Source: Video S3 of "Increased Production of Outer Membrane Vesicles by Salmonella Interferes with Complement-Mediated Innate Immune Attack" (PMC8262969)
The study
The authors purify outer membrane vesicles (OMVs) shed by Salmonella Typhimurium SL1344 lacking flagellins, and by mutants of it, count and size them by nanoparticle tracking analysis (NTA), and test how they interact with human serum complement, including the complement inhibitor Factor H.

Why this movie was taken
It is the scatter-mode NTA recording of purified OMVs in suspension from a quadruple mutant (pagC, rck, ompX and pgtE deleted) carrying a plasmid induced to express the outer membrane protein Rck. No bacteria or host cells are meant to be in view. The image is a single greyscale panel; bright spots are light scattered by particles, not a fluorescent label, so spot size on screen is not true vesicle size. The F-NTA instrument was a ZetaView. Companion movies show empty-vector and PagC samples, and fluorescence-mode recordings of Factor H labelling. Frame interval and scale are not given; no clock or scale bar is visible.

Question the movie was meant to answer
What particles are detected by scattered light in this sample, how many, and how do they move?

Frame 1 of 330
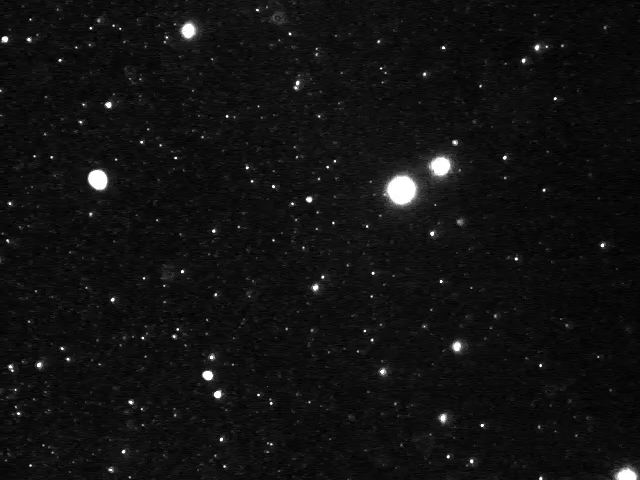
These particles are mostly, presumably, outer membrane vesicles: closed, non-living spheres that Salmonella pinches off its outer membrane, carrying lipopolysaccharide, outer membrane proteins and trapped periplasmic contents. The parent strain lacks PagC, Rck, OmpX and the protease PgtE, and Rck has been put back on a plasmid, so Rck is the only one of the four that the vesicles should carry. In other work, Rck, a small outer membrane protein with eight predicted membrane-spanning strands (PMC5727353), binds Factor H and helps bacteria resist complement (PMC3213152), and vesicles bearing it might capture Factor H away from the cell. This recording does not test that binding; it asks how many particles there are and, from their Brownian motion, how large, since smaller vesicles diffuse faster.

The suspension is well dispersed, with roughly 450 separate scatterers standing clear of the background and no network of clumps. Most are faint points; about fifteen saturate the detector, half a dozen of them as broad discs. For particles much smaller than the wavelength, scattering rises with roughly the sixth power of diameter, so modest size differences could produce much of this range. The brightest are probably large vesicles, aggregates or residual cell debris. Scatter identifies neither vesicles nor Rck, and one frame cannot show motion.

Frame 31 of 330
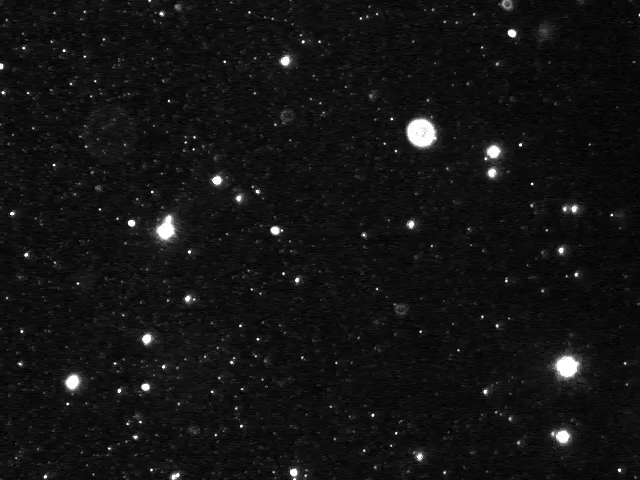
The suspended particles, presumably mostly vesicles, are carried passively by the liquid. Bright and faint scatterers creep together in one direction, then between frames 15 and 16 all of them shift about twice as far as in the fourteen frames before, and afterwards creep on at the old pace. Across that step small particles also change places relative to their neighbours, by about as much as 20 frames of ordinary diffusion would give. A brief surge of flow would carry neighbours along together, so an unrecorded pause is the better reading. The shared drift probably reflects residual flow or convection, and analysis must subtract it before sizing; it also sweeps at least one new bright particle in from the edge. The large bright pair keeps nearly the same spacing, consistent with slower diffusion of larger bodies.

By frame 31 the whole population has been replaced at once, too abruptly for diffusion or that drift. The instrument probably moved to another sampling position; 330 frames would fit eleven positions of 30, a usual setting on this instrument (PMC12385349). This second sample also has many faint scatterers and a few very bright ones, so the mixture is not peculiar to one spot. One bright, lobed scatterer could be an aggregate or overlapping particles.

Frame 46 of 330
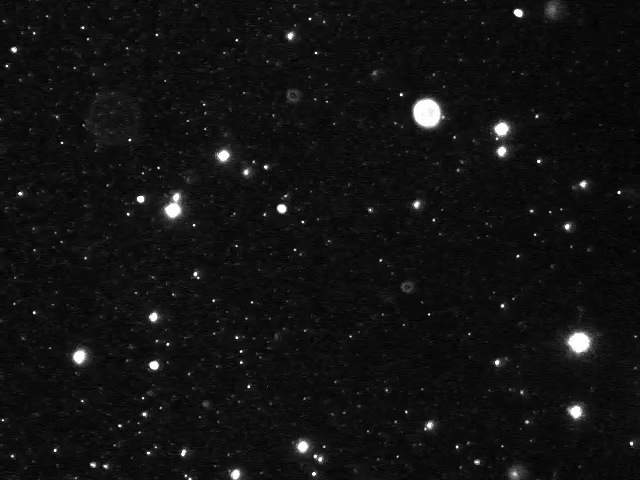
The same second population stays in view, carried by the liquid while Brownian motion rearranges its smaller members. Bright and faint scatterers creep together until frame 45, then shift about one and a half times as far in a single frame step as in the fourteen before it. The shift equals about 20 frames of the usual drift, and small neighbours scatter by about 20 frames of the usual diffusion. Drift and diffusion advancing by the same amount is what an unrecorded pause predicts and a surge of flow does not. A similar step came midway through the first population.

The two lobes of the lobed scatterer show a clearer neck as their glare shrinks, but their distance and tilt hardly change, so they are not visibly separating; attachment and two slow neighbours both remain possible. Elsewhere, a close doublet reads as one bright particle with a dim neighbour, because one member fades; it may have moved in depth, so this is not evidence of fusion.

Faint rings and discs drift too, so they are probably suspended particles out of focus, not dirt on the optics. No particle visibly swims against the flow, consistent with non-living vesicles.

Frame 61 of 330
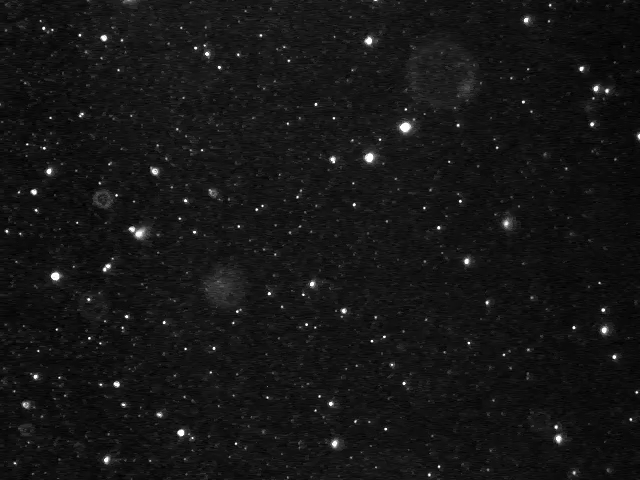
The second sample of suspended particles, presumably mostly vesicles, keeps drifting slowly and steadily through frame 59. The large step before frame 46 is not repeated, which fits an unrecorded pause rather than a lasting change in flow. Small scatterers still change position relative to their neighbours, and even the close bright pair varies slightly in spacing and tilt, so its members are probably not rigidly joined. The two lobes of the lobed scatterer stay side by side at nearly constant distance and tilt while drifting. Loose attachment is plausible, but large bodies diffuse so slowly that two close neighbours would look much the same over this time.

By frame 61 a third population has replaced them, 30 frames after the last replacement, strengthening the reading of 30 frames per sampling position. This sample has abundant small points but no scatterer as large and saturated as before; the broad dim discs are probably out-of-focus large particles. Rare large bodies therefore vary strongly between small volumes, so counts must be pooled across positions. More visible faint points need not mean more vesicles, because reduced glare or altered focus could reveal them.

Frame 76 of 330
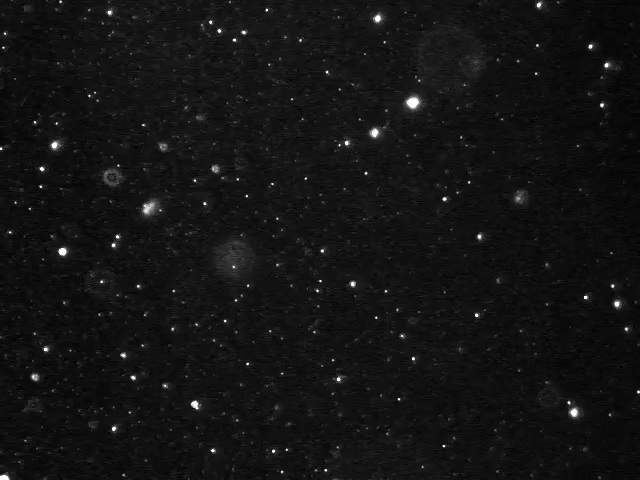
The third population remains in view, and its particles, presumably mostly vesicles, still ride a shared flow while diffusing individually. Drift is slow through frame 75, then between frames 75 and 76 bright and faint particles travel more than one and a half times as far as in the fourteen frames before, and many small ones change neighbours. The same step came midway through both earlier populations, so an unrecorded pause between two 15-frame blocks now looks much more likely than a chance surge of flow.

Particles also move in depth. A small point gradually brightens inside one broad disc, then shifts toward its edge after the jump, so it is probably an independent vesicle passing into focus. A bright particle farther away spreads into a mottled disc, probably leaving focus, and a tight doublet closes into one lobed spot. Brightness and apparent pairing therefore change without any need for growth or fusion, and depth motion cuts tracks short, which could bias counting and sizing.

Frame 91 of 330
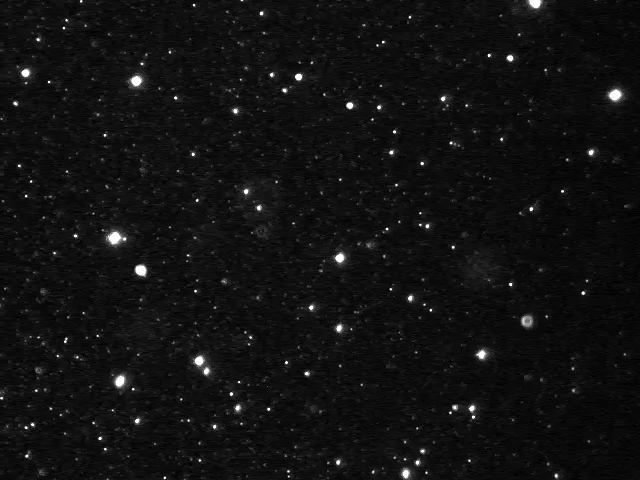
The third population keeps drifting slowly together through frame 89, with no second jump, which fits a pause between two 15-frame blocks. Within that shared flow, the small point seen against the broad disc wanders from below its centre to near it. That supports its being an independent small particle, probably a vesicle, at a different depth from the larger scatterer. Nearby, a dim, blurred particle sharpens and brightens within about three frames and stays bright, probably as it enters focus. The diffuse, mottled body becomes more compact and elongated, perhaps an aggregate tumbling or changing depth.

By frame 91 a fourth population has replaced them, again on the 30-frame schedule. It contains about ten very bright scatterers, clearly more than the third, alongside abundant faint points. Large vesicles, aggregates or debris are therefore patchily sampled, or more of them happen to lie in focus here. Such bodies can mask dim vesicles nearby, so bright-particle numbers alone cannot estimate vesicle concentration.

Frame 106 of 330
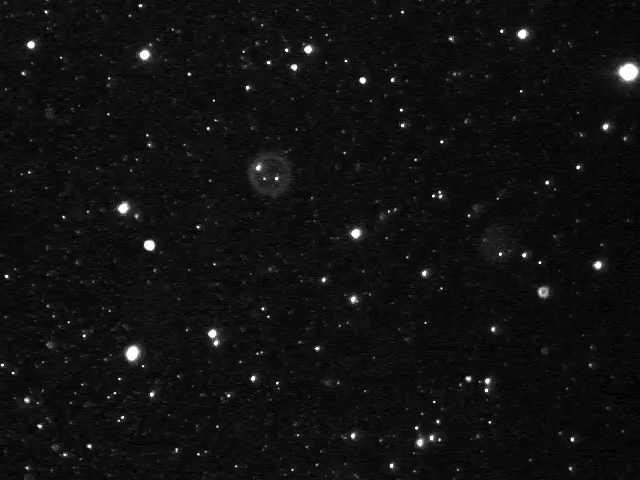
The fourth population, presumably mostly vesicles, drifts together slowly through frame 105, then between frames 105 and 106 covers more than one and a half times the ground of the previous fourteen frames, while many faint particles change neighbours. With the same step at the middle of every position so far, an unrecorded pause after 15 frames is the likeliest reading.

Individual particles also show that closeness is not binding. A small point approaches a brighter particle inside the broad disc, touches it on screen around frame 101, and stands clear by frame 106. The satellite beside one saturated scatterer also moves away. Both are better explained as neighbours passing at similar or different depths than as vesicles clumping. A tight bright doublet stays together but tilts and closes by about a fifth, mostly across the jump, so its status remains open.

The broad disc becomes distinct at the jump, probably a large particle changing depth during the pause. One bright particle dims steadily while another brightens after the jump, probably from movement through the illuminated, focused layer rather than changes in vesicle size. A single brightness reading is therefore a poor guide to size.

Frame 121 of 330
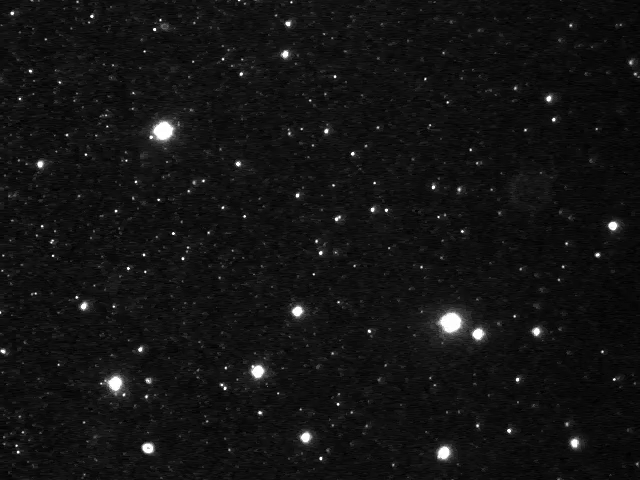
The fourth population of suspended particles, presumably mostly vesicles, keeps riding the same slow flow through frame 119 without another jump, again fitting one pause per sampling position. The three points seen against the broad disc rearrange as they drift: the smallest rises from below the other two until it lies nearly between them. They are therefore not fixed inside one body and are probably separate particles at different depths from the disc. The tight bright doublet turns by nearly 30 degrees while its members close by about a seventh. Both changes continue from the previous block, so the doublet is not a rigid aggregate; two independent neighbours or a loosely attached, tumbling pair would both fit. At least one moderately bright particle fades, probably as it leaves focus.

By frame 121 a fifth population has replaced them on schedule. It contains roughly ten bright bodies, including two exceptionally strong scatterers, amid abundant faint points. Those two are probably large vesicles, aggregates or debris. Faint scatterers recur at every position so far, whereas strong ones vary, so sparse large bodies remain the main source of visible sampling variation.

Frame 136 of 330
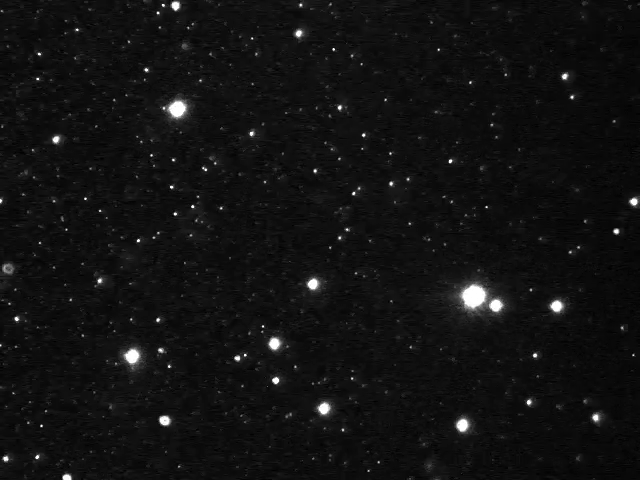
The fifth population of suspended particles, presumably mostly vesicles, drifts slowly together through frame 135, then moves about twice as far between frames 135 and 136 as in the previous fourteen frames, while many faint members change neighbours. This is the fifth mid-block jump in five positions, further supporting an unrecorded pause.

The strongest scatterer and its bright neighbour draw closer, slightly before the jump and mostly across it, closing about a sixth of their gap without touching. Flow that differs with depth could bring them together, and so could diffusion during the pause; nothing here shows attraction. If flow does differ, subtracting a single shared velocity could leave an error in sizing, especially for large, slow diffusers.

Elsewhere, one apparently single spot resolves into two points, so it was probably two particles overlapping. The strongest scatterer's glare grows, two weaker particles brighten and another dims, all probably through movement in depth within the light sheet. A faint broad ring fades while others briefly appear, as expected of out-of-focus particles.

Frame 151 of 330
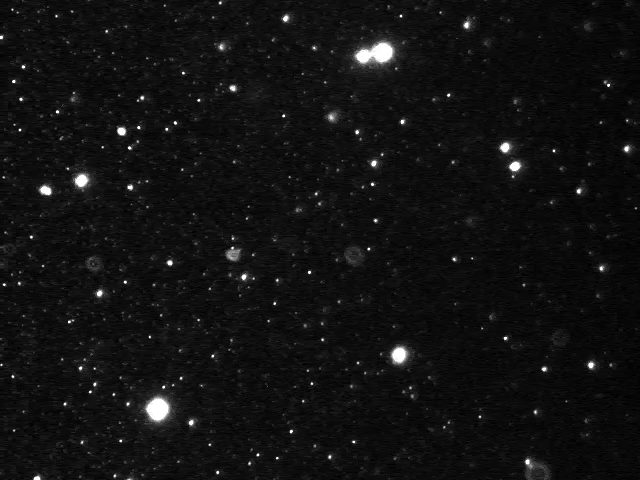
The fifth population of suspended particles, presumably mostly vesicles, keeps drifting slowly together through frame 149, without a second jump. The strongest scatterer and its bright neighbour now hold nearly constant spacing, closing by only a few per cent. Diffusion and a small difference in flow could each explain their earlier approach, and neither attraction nor binding is shown.

A small particle meets a brighter neighbour, merges with it into one spot around frame 141 and is apart again by frame 149. This passing overlap shows why momentary contact is poor evidence of aggregation, and such crossings can swap or break tracks. One ring near the edge brightens and sharpens while staying hollow, and a saturated scatterer shrinks as its small satellite fades, probably from movement in depth.

By frame 151 a sixth population has replaced them on schedule. A nearly touching saturated pair, several out-of-focus discs and abundant faint points show the same mixed suspension; whether that pair is joined remains open.

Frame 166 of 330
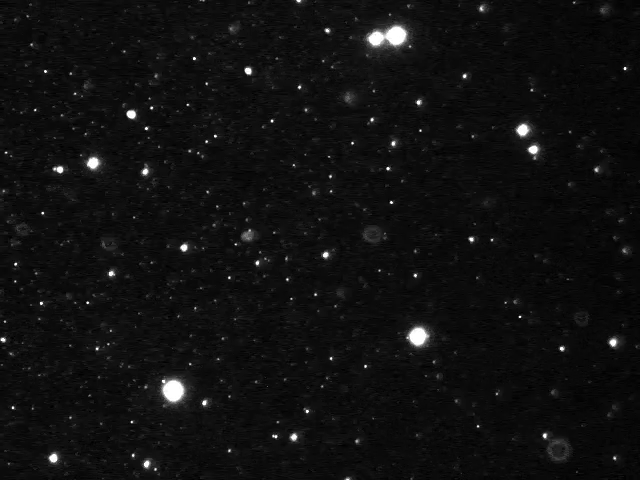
The sixth population of suspended particles, presumably mostly vesicles, drifts slowly together through frame 165, then moves nearly twice as far between frames 165 and 166 as in the previous fourteen frames, while many faint members change neighbours. This is the sixth mid-block jump at the same point, as a scheduled pause would produce.

The drift is not quite uniform: taken over hundreds of tracks, particles on one side of the field travel about a quarter farther sideways than those on the other, before and across the jump. Individual bright bodies can differ by more, because diffusion adds to the flow. This field-wide trend suggests that flow varies somewhat with position or depth, so sizing may need a local drift correction.

One elongated scatterer separates into two points by frame 156, and one then dims after the jump, best explained by overlapping particles at slightly different depths. The saturated pair stays close, its gap widening only slightly, so attachment remains unproven. Some discs fade while a few points brighten, probably through movement in depth.

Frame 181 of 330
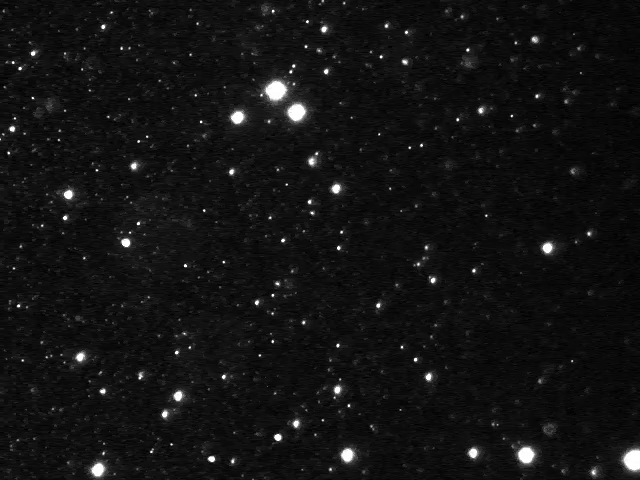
The sixth population of suspended particles, presumably mostly vesicles, rides a slow shared flow through frame 179 with no second jump, as a single pause per position predicts. Sideways drift remains somewhat greater on one side of the field. The saturated pair keeps its spacing throughout, so loose attachment stays possible, although slow diffusion of large bodies over so short a time would look alike. Two small neighbours instead vary in spacing and tilt from sample to sample, as independent Brownian motion predicts. One faint ring dims and returns while a lobed disc fades, probably through small depth changes.

By frame 181 a seventh population has replaced them on schedule, with about a dozen bright bodies, including three clustered but visibly separate ones. In both populations faint points thin out about threefold toward one side; bright scatterers thin there too, by at least half, and the background darkens. Because this recurs in different samples, uneven illumination or focus is likelier than real vesicle depletion, and vesicles of all kinds, dim ones most, may be undercounted there.

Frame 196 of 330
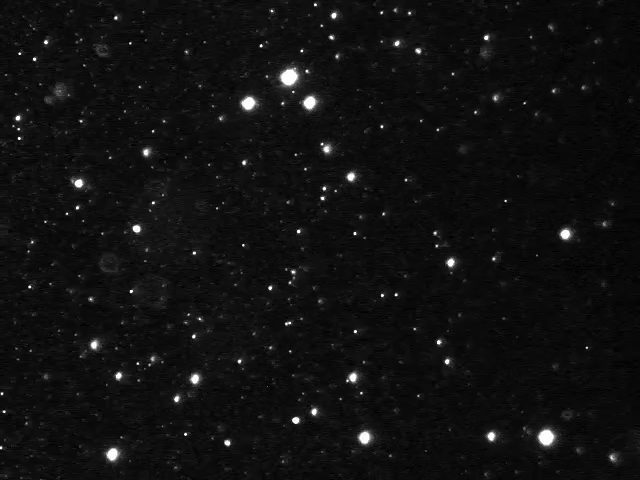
The seventh population of suspended particles, presumably mostly vesicles, drifts slowly together through frame 195, then travels nearly twice as far between frames 195 and 196 as in the previous fourteen frames. This seventh mid-block jump again fits a scheduled pause. Flow remains slightly uneven: particles on one side move about a third farther sideways than those on the other before the jump. One saturated body near the edge is carried out, so tracks are also lost to drift.

The three clustered bright bodies ride this flow, but two of them separate by nearly a tenth, mostly before the jump. They are therefore probably neighbours rather than one rigid aggregate. A dim satellite creeps around a brighter particle, from its upper flank to directly above it before the jump and onto the opposite flank after it. It is probably one particle diffusing around its neighbour, whether loosely held or merely passing.

The cluster's glare shrinks after the jump while a saturated body elsewhere stays strong, probably reflecting movement in depth. About a tenth fewer faint points are visible too; changed focus or illumination is likelier than vesicle loss.

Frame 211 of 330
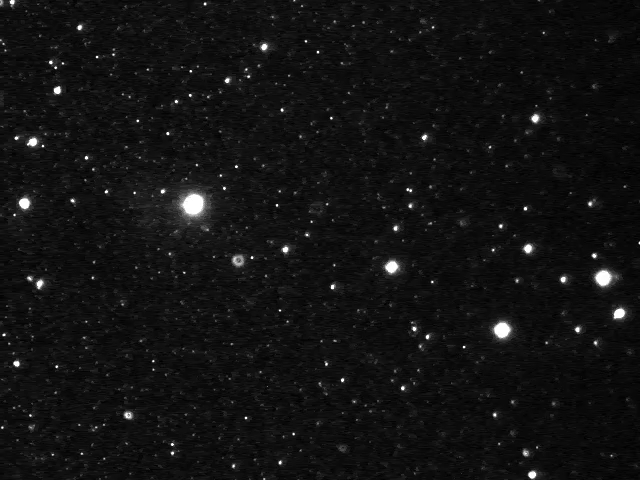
The seventh population of suspended particles, presumably mostly vesicles, drifts slowly together through frame 209 with no second jump. Sideways travel differs only modestly between the two sides of the field, by about a sixth, in the same direction as before. Two small neighbours below the bright cluster vary in spacing and tilt as they drift, as independent Brownian motion predicts. The cluster changes little, and the dim satellite keeps close to its brighter partner, so loose attachment of that pair remains possible. Faint points recover only in part within a few frames of the jump and then decline again, and the background dims with them, which favours a lasting change in illumination or focus over vesicle loss.

By frame 211 an eighth population has replaced them on schedule. One exceptionally strong scatterer, probably a large aggregate or debris, spreads a halo that could hide dim vesicles nearby. A few compact particles look hollow, but these rings are probably defocused diffraction patterns: vesicle membranes and lumens are too small to resolve here. Faint points again thin toward the same side, strengthening the case for uneven detection.

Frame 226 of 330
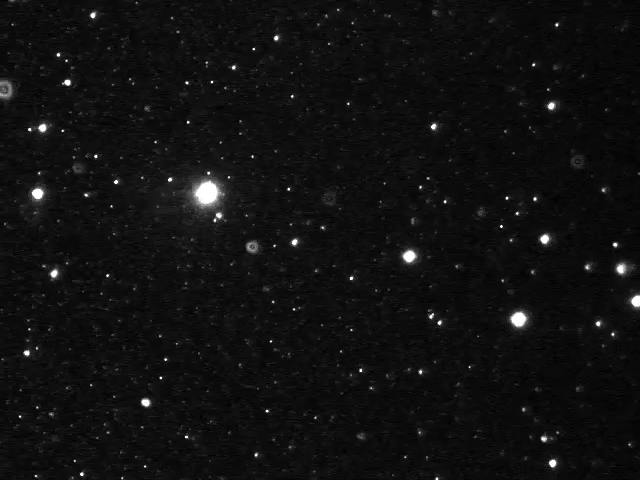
The eighth population of suspended particles, presumably mostly vesicles, drifts slowly together through frame 225, then moves more than twice as far between frames 225 and 226 as in the previous fourteen frames, the eighth mid-block jump consistent with a scheduled pause. Sideways travel is again about a third greater on one side of the field than on the other, so the uneven flow recurs.

Before the jump, two small neighbours turn from side by side to one above the other, drawing apart to about frame 220 and then closing again, as independently diffusing particles would. One hollow-looking scatterer fills into a compact bright spot, supporting defocus over a resolved vesicle lumen. Beside the strongest scatterer, a dim blur becomes a distinct point at nearly the same offset, probably entering focus, while a saturated body elsewhere shrinks. Fewer faint points are visible after the jump, as in the seventh population; this recurrence probably reflects altered focus or illumination, so dim vesicles may be counted less completely in the second half-block.

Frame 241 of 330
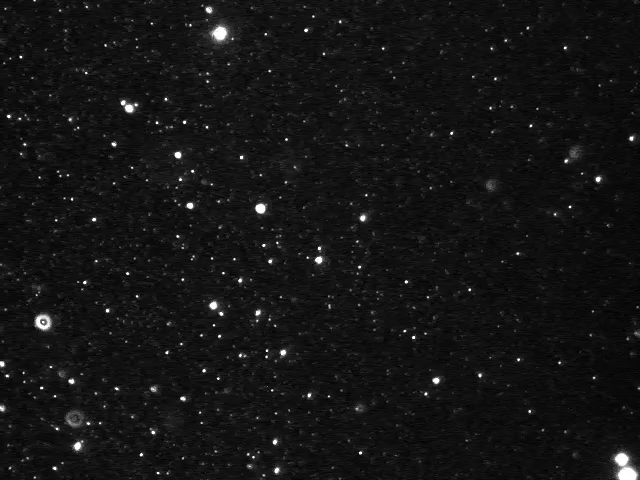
The eighth population of suspended particles, presumably mostly vesicles, drifts slowly together through frame 239 without a second jump. Sideways travel is still about a third to two fifths greater on one side of the field, so the flow does not even out after the pause. Beneath the drift, a small point near the strongest scatterer moves gradually away from it, while two small neighbours elsewhere draw slightly closer, as independent diffusion would allow. The satellite on its other side stays close, so attachment remains unresolved. Faint points become somewhat clearer within a few frames of the jump, probably as the video encoding settles, but never regain their number at the start of this position; the poorer detection therefore lasts through the second half-block.

By frame 241 a ninth population has replaced them on schedule. Abundant small points surround fewer very strong bodies, including a nearly touching saturated pair, with no single dominant scatterer. Faint points thin toward the same side again, favouring uneven detection over real depletion.

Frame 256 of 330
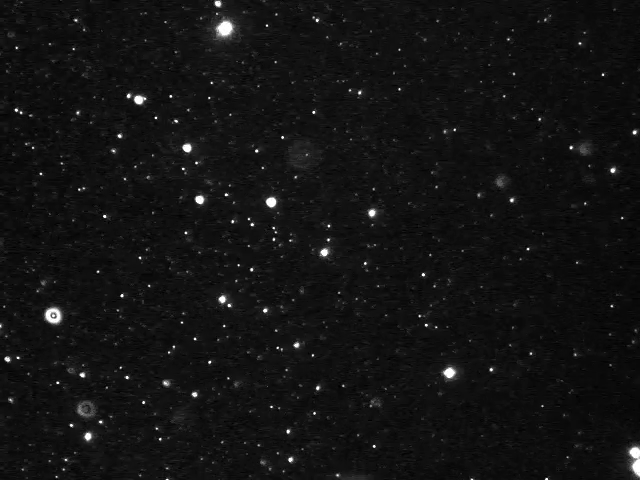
The ninth population of suspended particles, presumably mostly vesicles, drifts slowly together through frame 255, then moves nearly twice as far between frames 255 and 256 as in the previous fourteen frames. This ninth mid-block jump again fits a scheduled pause. Neighbouring bright bodies differ up to about twofold in sideways travel, which hides the trend when only a few are compared, but over all tracks the same side still moves farther before the jump. Flow varying with position or depth, plus diffusion, could explain both.

Two dim satellites flank one bright particle: one moves outward, mainly across the jump, while the other shifts around its partner, so neither looks rigidly attached. A small point appears beside another particle by frame 246 and persists, probably entering focus. A broad disc emerges gradually and one particle brightens strongly after the jump, again probably through movement in depth. The saturated pair lies at the edge and drifts partly out of view, so its spacing cannot be followed and attachment stays unresolved.

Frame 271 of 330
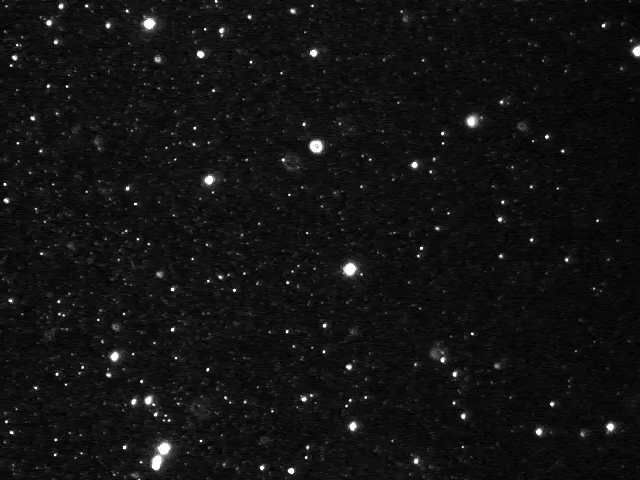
The ninth population of suspended particles, presumably mostly vesicles, drifts slowly together through frame 269 without a second jump, again fitting one pause per position. Among three small particles initially stacked beneath a bright body, the lower two close in and overlap into one spot by frame 266. Nearby, another small pair turns from tilted to level while drawing closer, and a third pair separates. These different outcomes within one drift point to independent diffusion rather than general attraction; the overlap does not show fusion. The broad disc fades, probably by moving in depth, while a hollow scatterer keeps its ring, as expected of a large, slow particle at nearly constant defocus.

By frame 271 a tenth population has replaced them on schedule, including a nearly touching saturated pair. Similar bright doublets have recurred in several positions, but resolvable close pairs of bright scatterers are about as frequent in this recording as random placement would give, so the doublets alone are no evidence of aggregation. Faint points again thin toward the same side.

